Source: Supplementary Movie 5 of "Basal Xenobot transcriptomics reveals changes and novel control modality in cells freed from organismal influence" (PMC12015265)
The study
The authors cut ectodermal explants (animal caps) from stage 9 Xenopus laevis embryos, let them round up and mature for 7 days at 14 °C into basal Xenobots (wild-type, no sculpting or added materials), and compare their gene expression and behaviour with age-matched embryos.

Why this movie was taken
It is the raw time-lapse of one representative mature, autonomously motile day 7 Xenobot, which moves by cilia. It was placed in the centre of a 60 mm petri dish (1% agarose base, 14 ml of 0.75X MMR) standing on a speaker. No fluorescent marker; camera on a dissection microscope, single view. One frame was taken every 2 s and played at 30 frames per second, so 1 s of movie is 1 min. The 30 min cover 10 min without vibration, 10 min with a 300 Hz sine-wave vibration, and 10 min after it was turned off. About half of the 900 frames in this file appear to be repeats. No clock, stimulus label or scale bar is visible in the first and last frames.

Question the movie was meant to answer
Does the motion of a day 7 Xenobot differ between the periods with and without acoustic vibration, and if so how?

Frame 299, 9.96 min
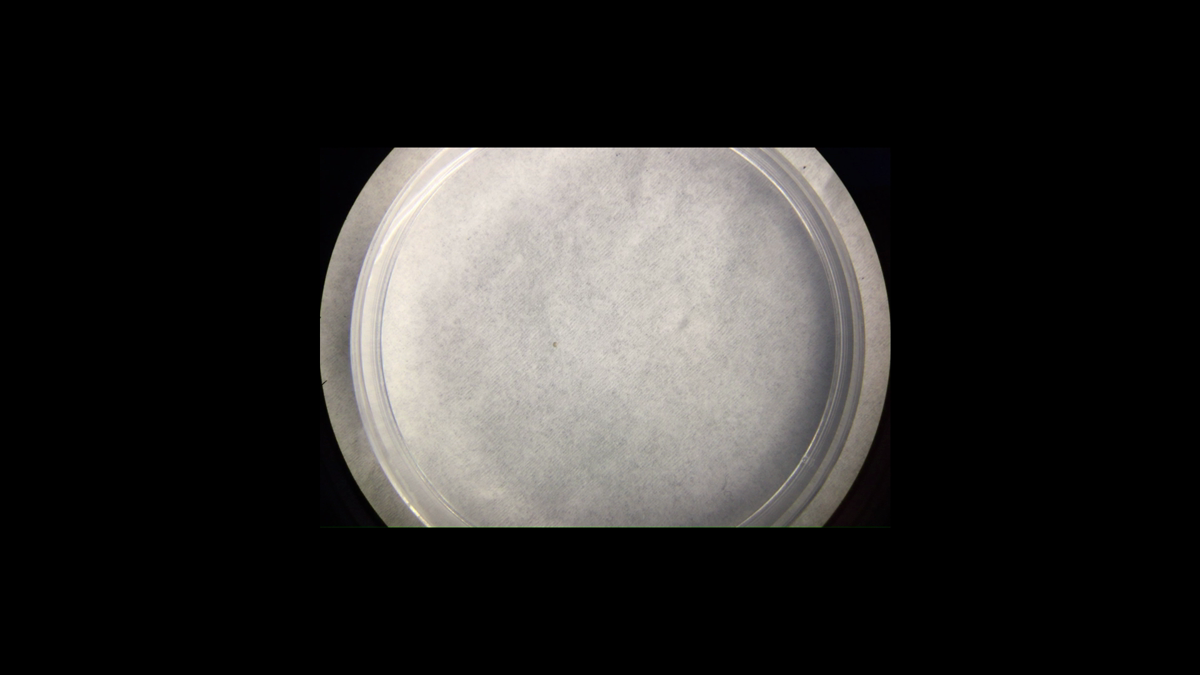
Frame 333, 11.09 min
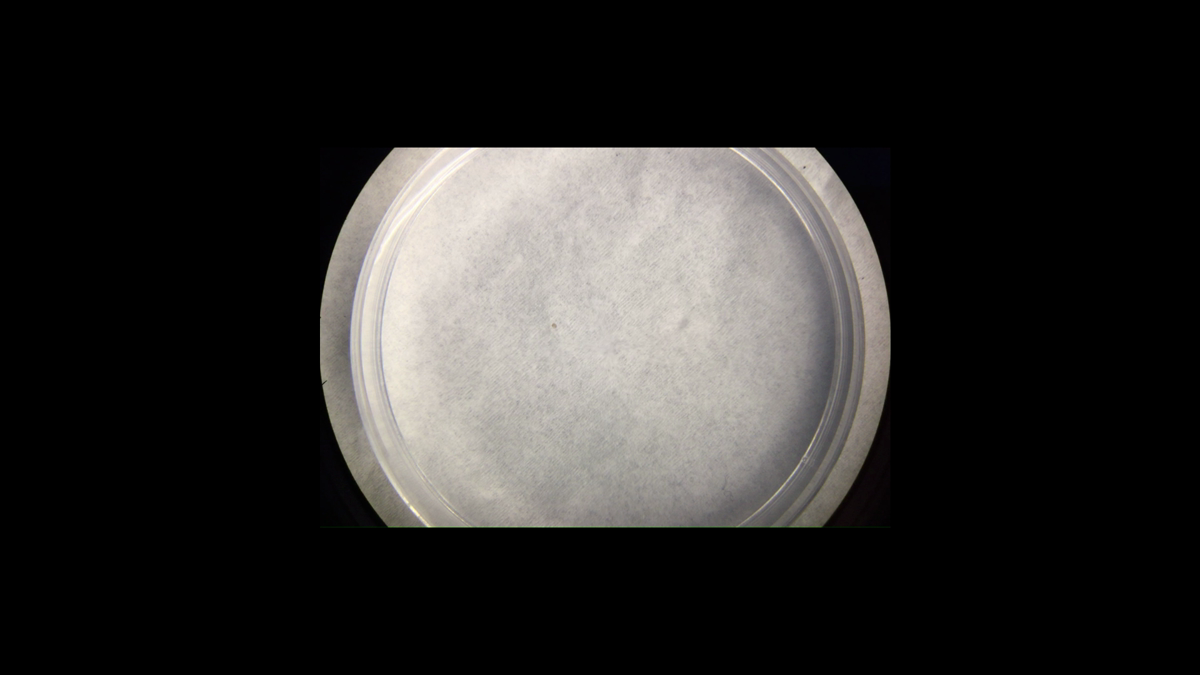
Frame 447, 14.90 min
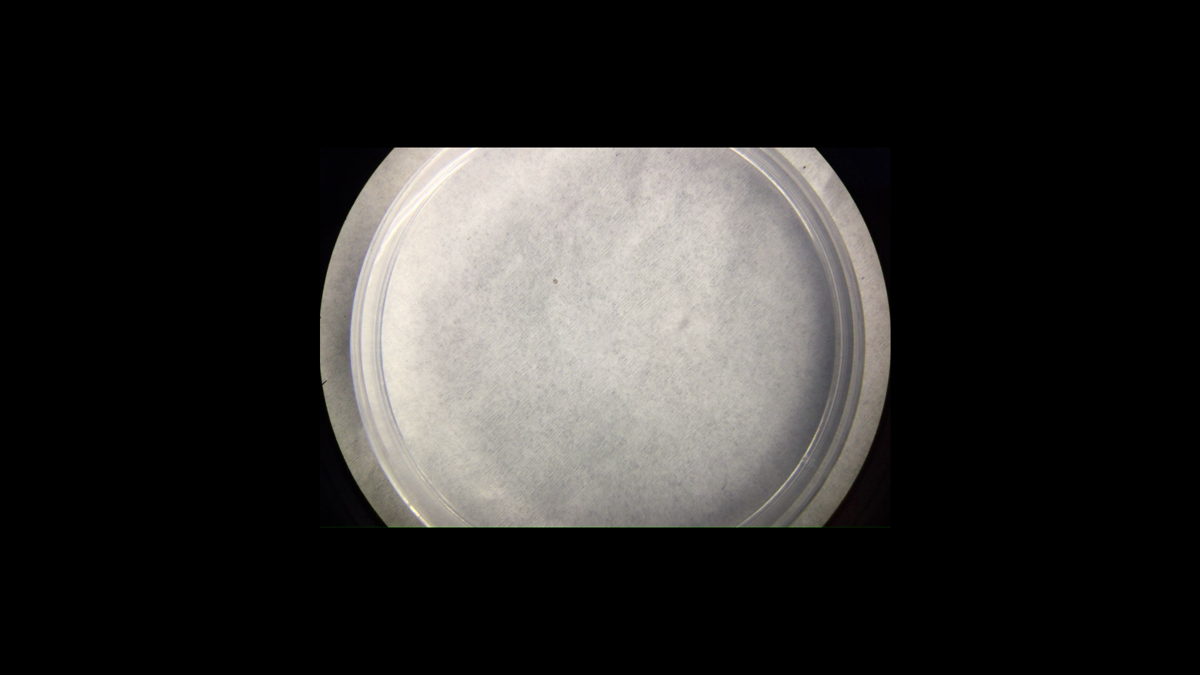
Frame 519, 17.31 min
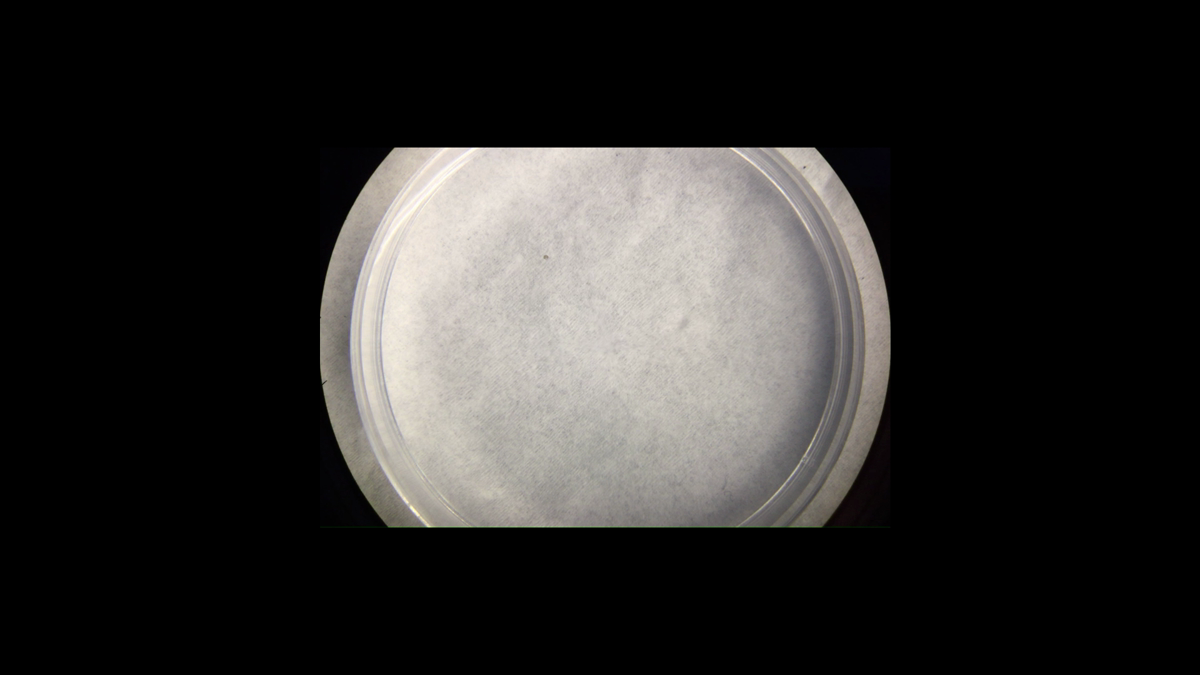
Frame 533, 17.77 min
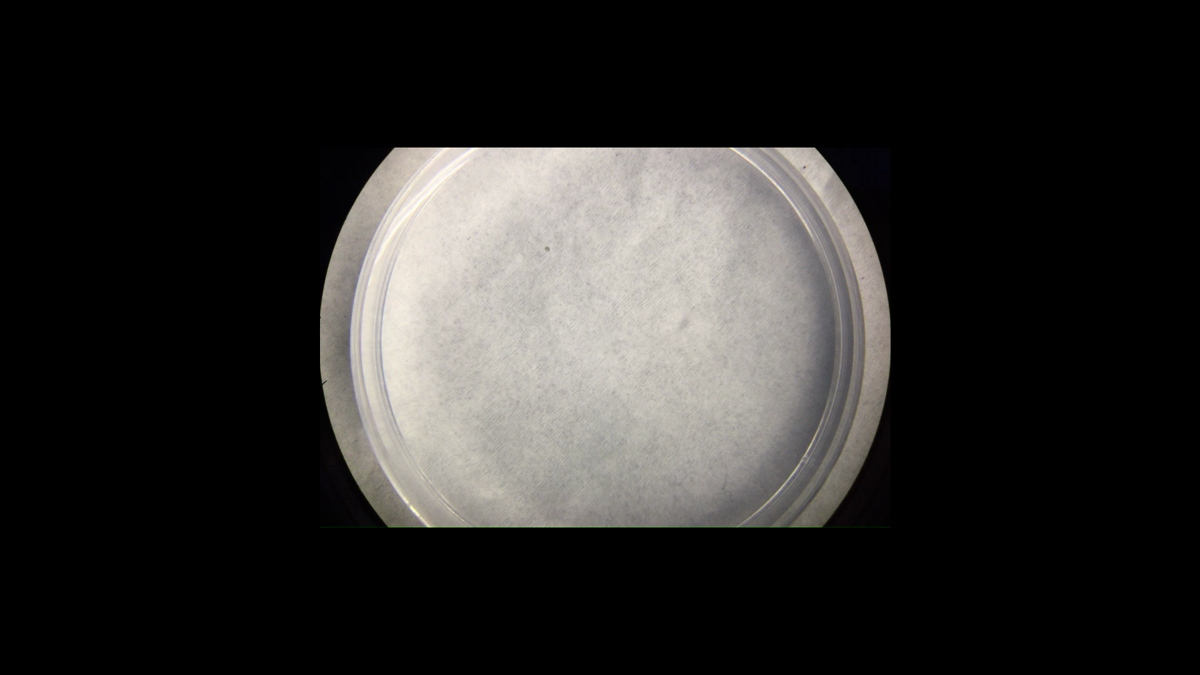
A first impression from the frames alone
Vibration reversibly turns tight looping into a fast, open path across the dish. In the frames the Xenobot advances about 2.8 mm net in 10 silent min, about 14 mm in 10 min of 300 Hz vibration, and about 2.9 mm in the next 10 silent min. By the notes, mean path speed was about 21, 31 and 25 µm/s, and the path turned nearly 3° per second before the sound but about 0.6° per second late in it. The change begins within about half a minute of sound-on and the extra speed falls within about 20 s of sound-off. A nerveless ball of ectoderm is not expected to respond to sound in an organised way, so this is either a cellular response or passive carriage. The path alone does not decide. The period after sound-off acts as a control against slow drift over time, but this is one body and one exposure.

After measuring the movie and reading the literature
Xenobot's run in sound; control tadpole speeds up too
One day 7 Xenobot stops looping and runs across the dish while a 300 Hz tone is on, as its paper already reports, but the single anaesthetised tadpole shown as the unresponsive control also roughly doubles its speed in the tone, so whether the run is a cellular response or partly a physical push is not settled.

Cause cannot be settled here: no tracer, immobilised day 7 Xenobot or sham tone was filmed. What follows rests on one day 7 Xenobot, one embryo and one day 1 Xenobot.

The Xenobot does what the first reader said. Over three 10 min periods it advances 24, 118 and 24 px net, with mean path speed 0.167, 0.257 and 0.202 px/s. Speed clearly leaves its silent range 12-24 s after the "Vibration ON" label and falls within about 24 s of "OFF". Two details were missed: two near-stops at cusps, and loops that stay wide and slow-turning for about 7 min afterwards.

The main result is not new. The paper describes rotational, then linear/arcing, then rotational motion with raised peak velocity in seven Xenobots, and Fig. 4G plots this path.

The open question is active response or passive carriage. The body's long axis turns with the path in silence, 2.6-2.9 deg/s, but at 0.2-0.9 deg/s in the straight stretches, so spin really slows. With swimming tied to that axis, the first 6 min of sound fit unchanged swimming (0.160 against 0.163 px/s) and drift raised from 0.046 to 0.156 px/s in nearly the same direction. This depends on a half-turn correction chosen by fit, and the last 4 min fit faster swimming instead.

The controls cut both ways. The day 1 Xenobot shows no sound-locked motion, against carriage, although without cilia it may sit on the agarose (inference). The tricaine-treated embryo, whose group is reported as not significantly changed, changes in its own movie: eye speed 0.109, 0.234 and 0.125 px/s, with a kink at sound-on. Its sideways slip rises from 0.049 to 0.096 px/s within two minutes and drops from 0.048 to 0.014 at sound-off. Against a simple push, its forward speed rises too, speed and slip were already climbing, speed declines before sound ends, a whole-period fit shows no extra drift (0.057 both before and during), and half-period drift directions disagree with each other and with the Xenobot's.

I put a substantial non-specific physical effect at 45% and an essentially active response at 40%. The movies show that this one control embryo was not unresponsive; they do not show that embryos in general respond, nor why. Beads, cilia-arrested day 7 Xenobots, sham tones, and mean speed and slip for all five embryos would decide. The finding belongs to the source paper; only this caveat is added.

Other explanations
1. Active ciliary response (authors' reading), about 40%. For: spin really slows; late swim fit is 0.256 against 0.163 px/s; loops stay wide for minutes after sound-off, an after-effect plain flow would not leave; the paper's day 1 bodies (n = 9) do not move; embryo forward speed also rises, so both could be speeding up cilia. Against: drift explains the first 6 min without faster swimming, and the embryo responds too, so a Xenobot-specific sense is not shown by these representative movies. The day 1 control lacks cilia and may simply rest on the agarose (inference).
2. Changed contact with the agarose as sole cause, about 10%. Would affect day 7 bodies and embryos but not a settled day 1 body. Untested.
3. Spontaneous gait change coinciding with sound, about 4%. Changes at both label times in 2 specimens argue against; there is one exposure each and no sham.
4. Tracking, frame or display artefact, about 1%. Background shift about 0.2 px, smooth resolved steps, authors' track shows the same path.

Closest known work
PMC12015265 (opened): nearest; same movie and same result. Left as new is only the re-measurement: spin, drift fit, slow loop recovery, and the speed and slip change in its one displayed embryo, which the paper's group test calls non-significant.
PMC13185861 (opened, passages): neurobots and biobots loop spontaneously, with constant or changing radius. Same kind of looping; no sound or vibration test in the passages found.
PMC10811512 (opening only): Anthrobots, cilia-driven with motility patterns starting from tight loops; human cells, no sound seen.
PMC9124176 (abstract only): acoustic streaming carries cells in a petri dish, but at 100 MHz.
PMC8794055 (abstract only): Xenopus tadpole lateral line drives muscular responses to water suction; not tricaine-treated gliding.
No paper found in nine searches reports a sound-locked speed or slip change in tricaine-treated Xenopus embryos.

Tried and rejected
Global darkest-spot tracking jumped to the rim during illumination changes; replaced by local tracking. Body rotation by wide-window moments, polar correlation and colour or grey dipoles failed even in silent loops, because a background ghost moved with the crop; a tight thresholded axis recovered the silent rotation and was kept. Constant drift plus constant spin over 10-20 min fits poorly (rms 4.2 px). A search for drifting specks showed only the Xenobot and illumination change; with no known tracer present this is no evidence for or against flow. The first embryo track by large-blob centroid was polluted by shadow; the eye was tracked instead. One fixed stream for both specimens was rejected: fitted directions differ.

